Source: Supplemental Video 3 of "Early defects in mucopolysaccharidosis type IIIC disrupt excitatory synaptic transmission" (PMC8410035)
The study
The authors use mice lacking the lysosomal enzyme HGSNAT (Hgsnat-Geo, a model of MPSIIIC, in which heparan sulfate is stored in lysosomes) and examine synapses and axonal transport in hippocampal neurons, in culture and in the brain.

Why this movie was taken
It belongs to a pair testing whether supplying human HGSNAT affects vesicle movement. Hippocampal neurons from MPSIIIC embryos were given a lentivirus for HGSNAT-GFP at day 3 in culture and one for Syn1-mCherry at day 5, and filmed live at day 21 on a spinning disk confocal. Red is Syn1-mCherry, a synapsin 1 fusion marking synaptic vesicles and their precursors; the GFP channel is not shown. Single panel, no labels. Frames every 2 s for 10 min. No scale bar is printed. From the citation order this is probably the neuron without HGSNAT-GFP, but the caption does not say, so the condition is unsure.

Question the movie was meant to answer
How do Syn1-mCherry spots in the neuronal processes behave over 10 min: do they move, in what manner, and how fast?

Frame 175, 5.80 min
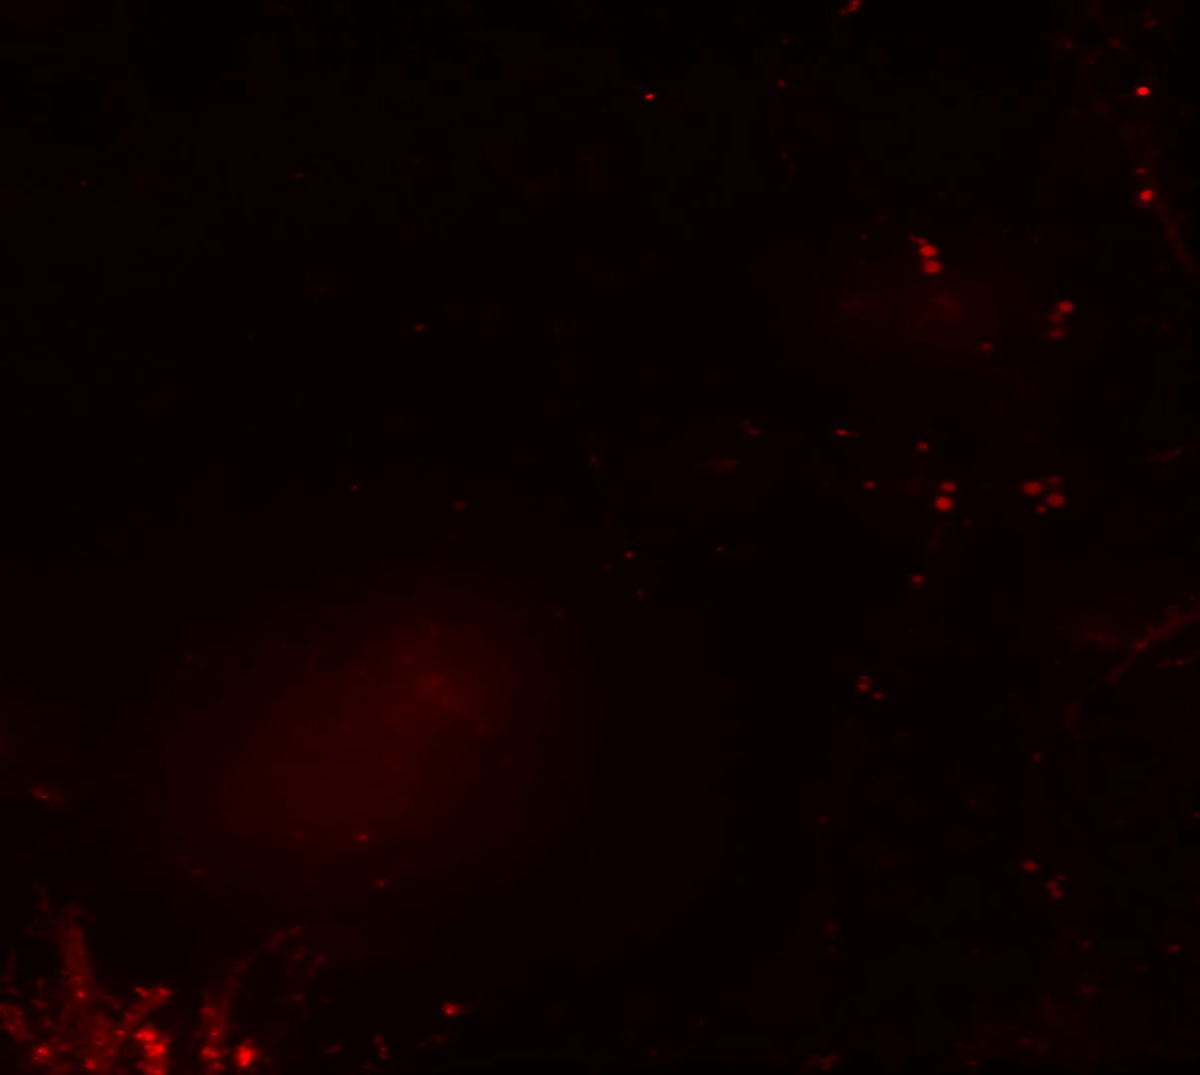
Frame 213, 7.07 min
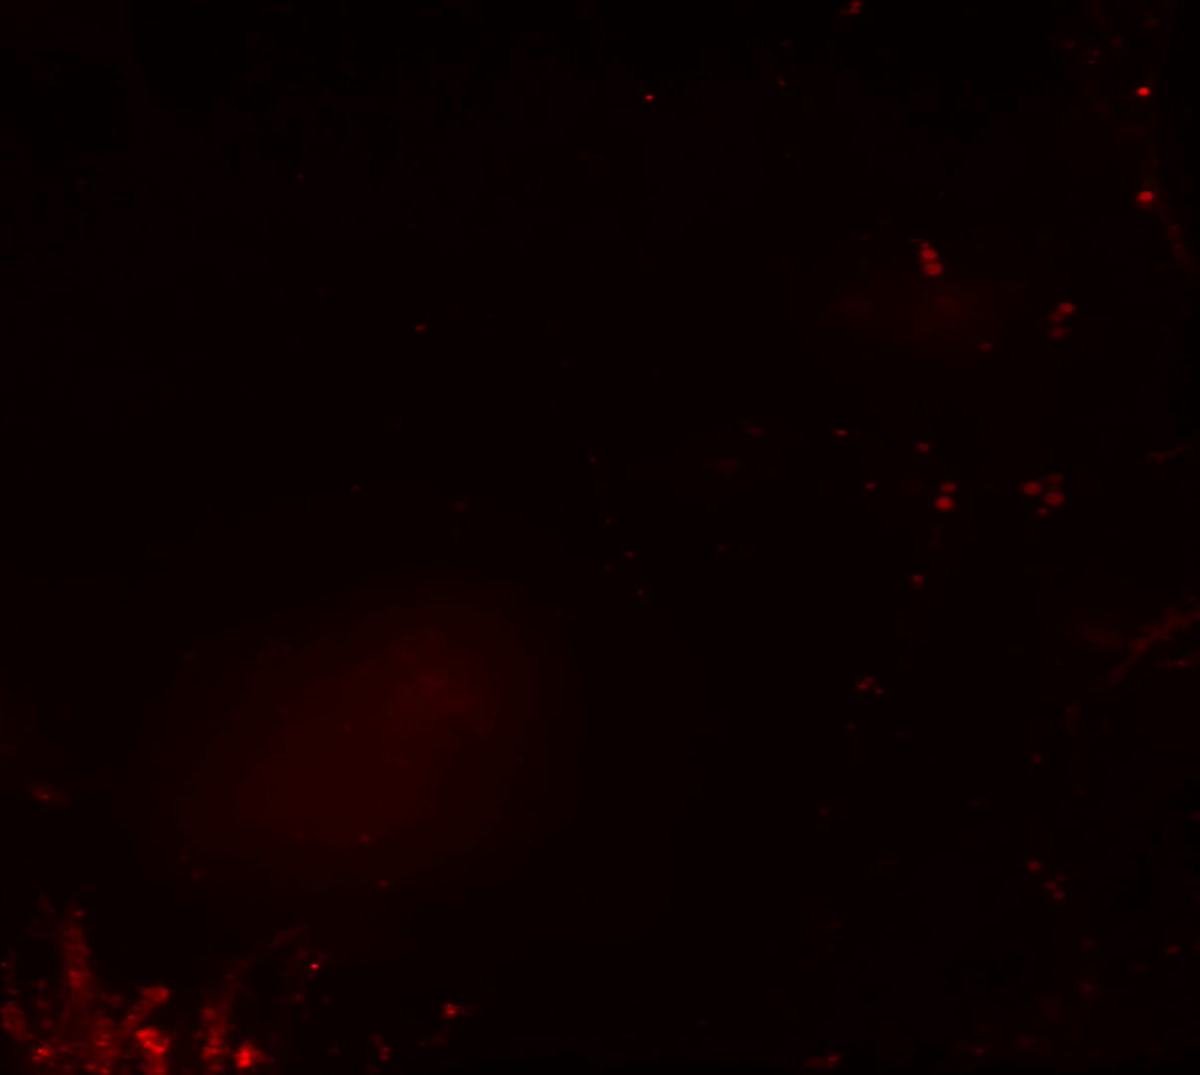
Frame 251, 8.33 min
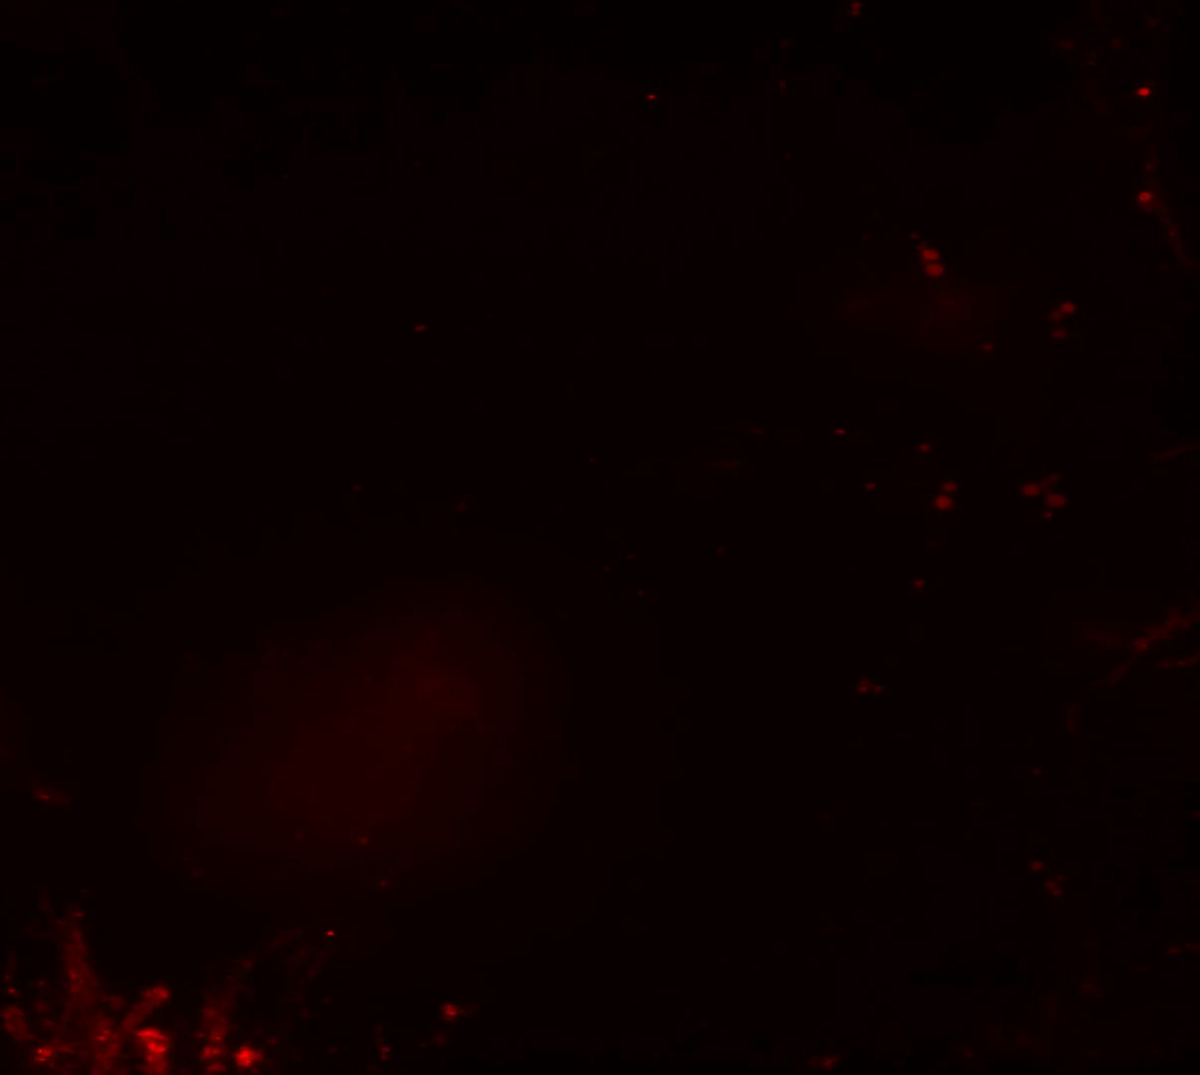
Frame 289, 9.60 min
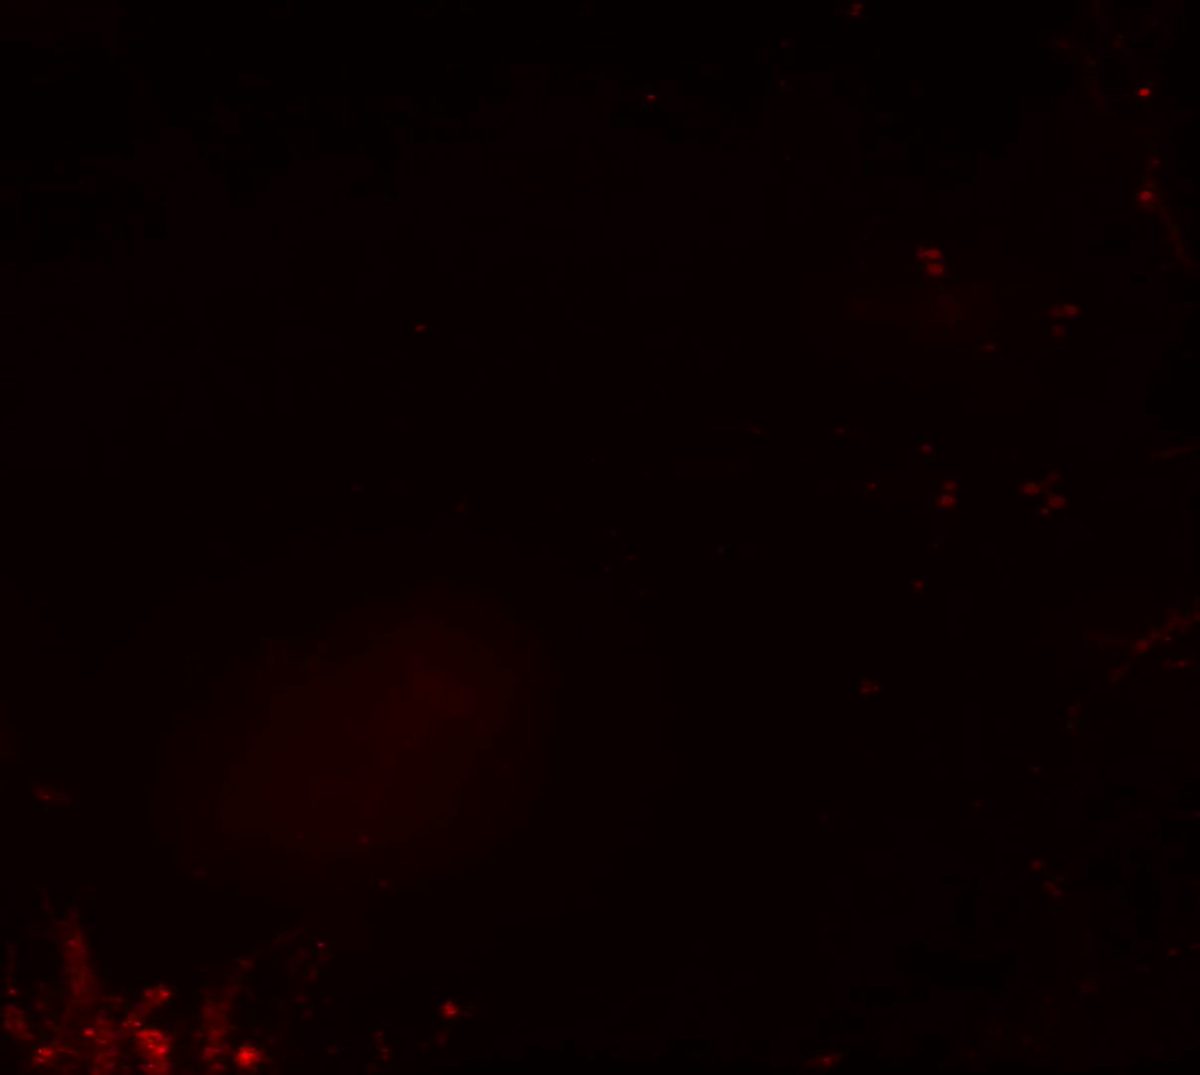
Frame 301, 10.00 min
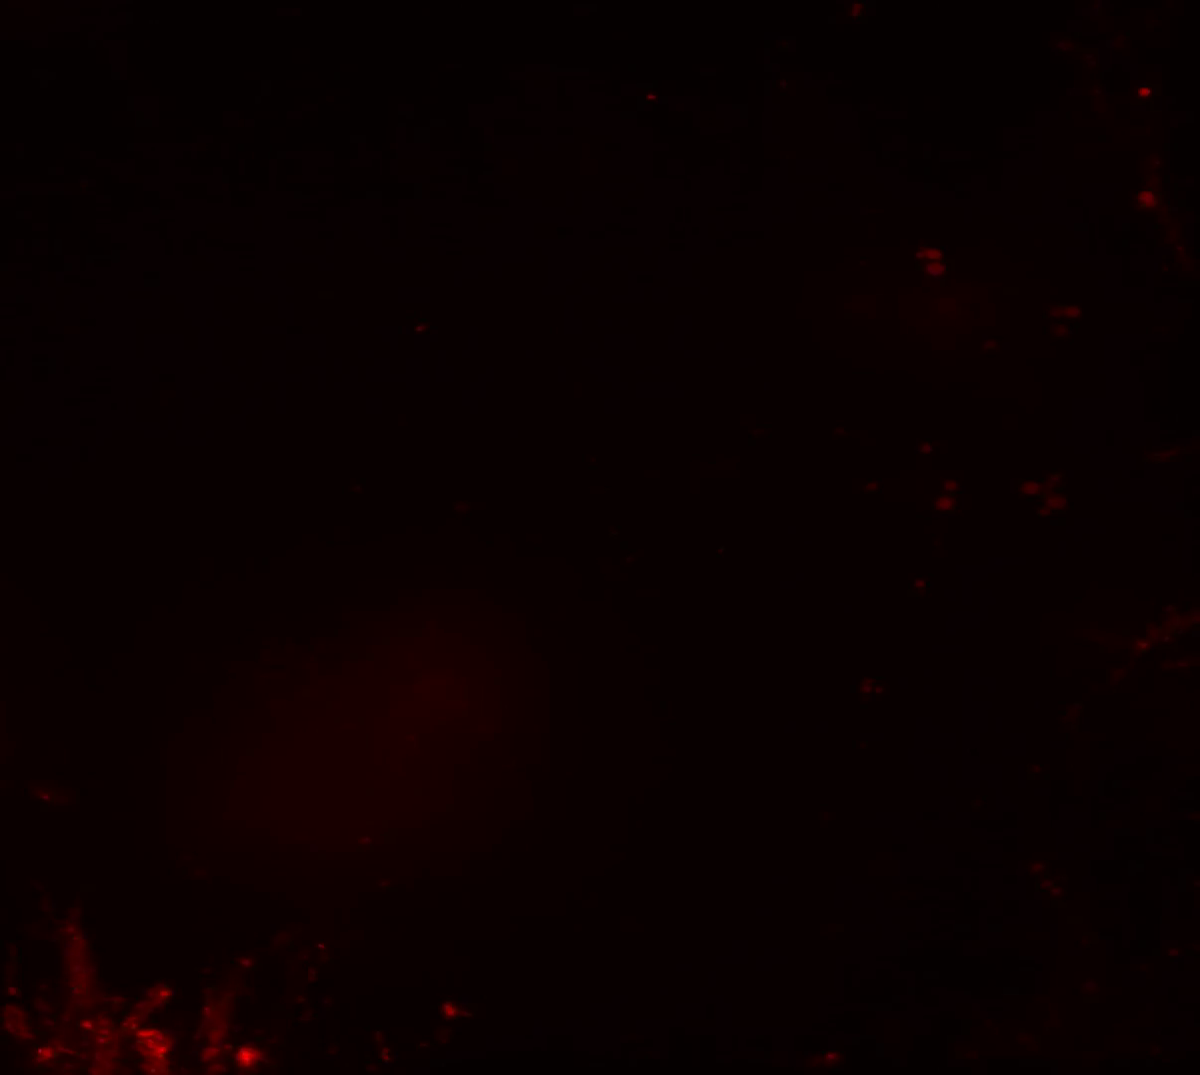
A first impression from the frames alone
A late-arriving packet is far brighter than its faded neighbours, as if carrying unbleached synapsin. At about 7.03 min a compact spot appears on a fine branch and outshines nearby puncta that have been fading for 7 min. It then dims strongly itself by 9.4-10.0 min. Spinning disk illumination also bleaches material above and below focus, so a freshly bright packet more likely came from outside the illuminated field than from a small focus change (inference). The bleached field would then act as an accidental pulse-chase that picks out newly imported cargo. The approach itself is not seen, and an initially very bright packet would give the same picture.

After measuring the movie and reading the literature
Late bright packet had a dim approach
One spot of synapsin that suddenly outshines its faded neighbours after seven minutes is real, but a dim signal can be followed up the same branch for about 14 s beforehand and several old spots are still as bright, so its brightness is not evidence that it carries unbleached protein, although that is not excluded.

Synapsin-mCherry marks clusters of synaptic vesicles and their travelling precursors. This film bleaches heavily, and the first reader proposed that a bright late arrival must have come from outside the light, carrying fresh fluorophore. The test that would decide it, separate z-planes or a convertible label, cannot be run on this file. Everything here concerns one packet.

The spot is real. It is faint in frame 211, sharp in frame 212, then sits on a fine branch for about 40 s before moving on and partly retreating. It outshines all but about 6 of 540 old spot sites at that time and is the clearest of 9 newcomers after frame 60. Nothing global happens in those frames.

The approach, said to be unseen, is in the pixels. Subtracting the scene from just before shows extra signal building on a resident some 30 pixels below. It leaves upward at frame 205, becomes a faint wide excess through frames 206-210, and joins the packet at 211-212 (kymograph). The same path laid on 3,000 other places matched it in 0.1%, and 0 of 90 earlier times did. No equally bright spot vanishes elsewhere.

The simplest reading is that it climbed from the edge of a thin slab, five combined planes, into focus. That is inference. Against it, the signal was compact at 204-205 before it broadened, and the brightening also appears in a wide aperture, so gain of material cannot be ruled out. Static neighbours did not sharpen, so any focus change was the packet's own.

The brightness is not special. It sits at the 74th percentile of frame-1 spots, 23% of which were saturated. The reader is right that material above and below focus bleaches: haze falls to roughly a quarter. But a packet that began above the display ceiling could still look like this. A saturated spot did occupy its later parking place until about frame 73; identity is unproved, and its expected bleached brightness is about half the packet's. The later dimming discriminates nothing, being flat first and then stepped.

None of 3 other films has an isolated equivalent. Figure 10E shows this field as the neuron without HGSNAT-GFP, but its kymograph is from another process. The paper's stationary or wiggling vesicles fit the packet's pause, step and return. Watching cargo enter a bleached stretch is established, and synapsin exchange at boutons has been measured by bleaching.

Import of unbleached cargo is not excluded, because history before about frame 192 is untraceable, but nothing here requires it. The finding is ordinary.

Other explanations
1. Import of unbleached synapsin from outside the illuminated field (first reader), about 25%. For: brighter than 98.9% of 540 residents at 7 min; the dim object cannot be traced before about frame 192, and bleaching over 14-40 s is small, so earlier entry from outside is not excluded. Against: starting brightness is ordinary for frame 1 and matched by about 6 residents at 7 min. Decay does not discriminate: half-life about 3.9 min in the first 40 s, 1.6 min over the whole track, mixed with positional steps.
2. Return of an earlier resident (a subcase of the best explanation, perhaps 10-15%). A saturated spot jittered at about (321,936), the packet's later parking place, fell from 9,926 to 1,166 by frame 73 and was gone by frame 77, faster than the haze. Against: bulk bleaching would predict roughly 2,500 units rather than 5,500, although saturation makes this weak.
3. Merger or condensation of dim material into a bright spot in plane, about 12%. For: signal rises even in a wide aperture and the excess is compact at 204-205. Against: neighbours do not lose matching signal.
4. Codec, stage or global focus artefact, about 3%. Against: no global change at 209-214, static neighbours steady, and the spot persists and moves for 3 min.

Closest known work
Nearest for the behaviour: PMC8410035 (source, opened in passages): same movie and field; reports stationary or wiggling Syn1 vesicles, nothing about this packet.
Nearest for the method idea: PMC12177357 (opened in passages): says earlier AMPA receptor work bleached neurite sections and tracked vesicles entering them, and warns that this biases detection. Same logic as the proposed accidental pulse-chase; differs in being deliberate and in cargo.
PMC5819658 (opened in passages): GFP-synapsin bouton FRAP in hippocampal neurons with about 70% recovery in controls, citing lateral synapsin movement between synapses. Same protein; deliberate single-bouton bleach and averaged recovery.
PMC10527734 (opened in passages): review of moving packets of several organelles carrying Synapsin 1; no bleaching test.
PMC3103415 (opened, one passage): SV-protein transport imaging; only describes limiting bleaching.
PMC7578807 (abstract only): short bouts of axonal vesicle movement.
Left as new: only the description of this one packet's dim approach, which is not a general finding.

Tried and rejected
Decay comparison: confounded by saturation at the start, positional steps and unequal resident decay. Non-saturated residents fall to a median 0.47, 0.25 and 0.13 at 1, 2 and 3 min over the whole field, local ones to about 0.66, 0.44 and 0.34; the packet keeps about 0.9, 0.48 and 0.3, so it matches neither cleanly.
In-plane jump: no matching loss.
Origin from the dim resident at (306,1011), which fades about frames 185-190: change only about 2 SD, not claimed.
Width as proof of defocus: not monotonic, so it stays an inference.
Newcomer brightness against time: too few isolated newcomers.
First detector run returned nothing; rerun in 14-16.

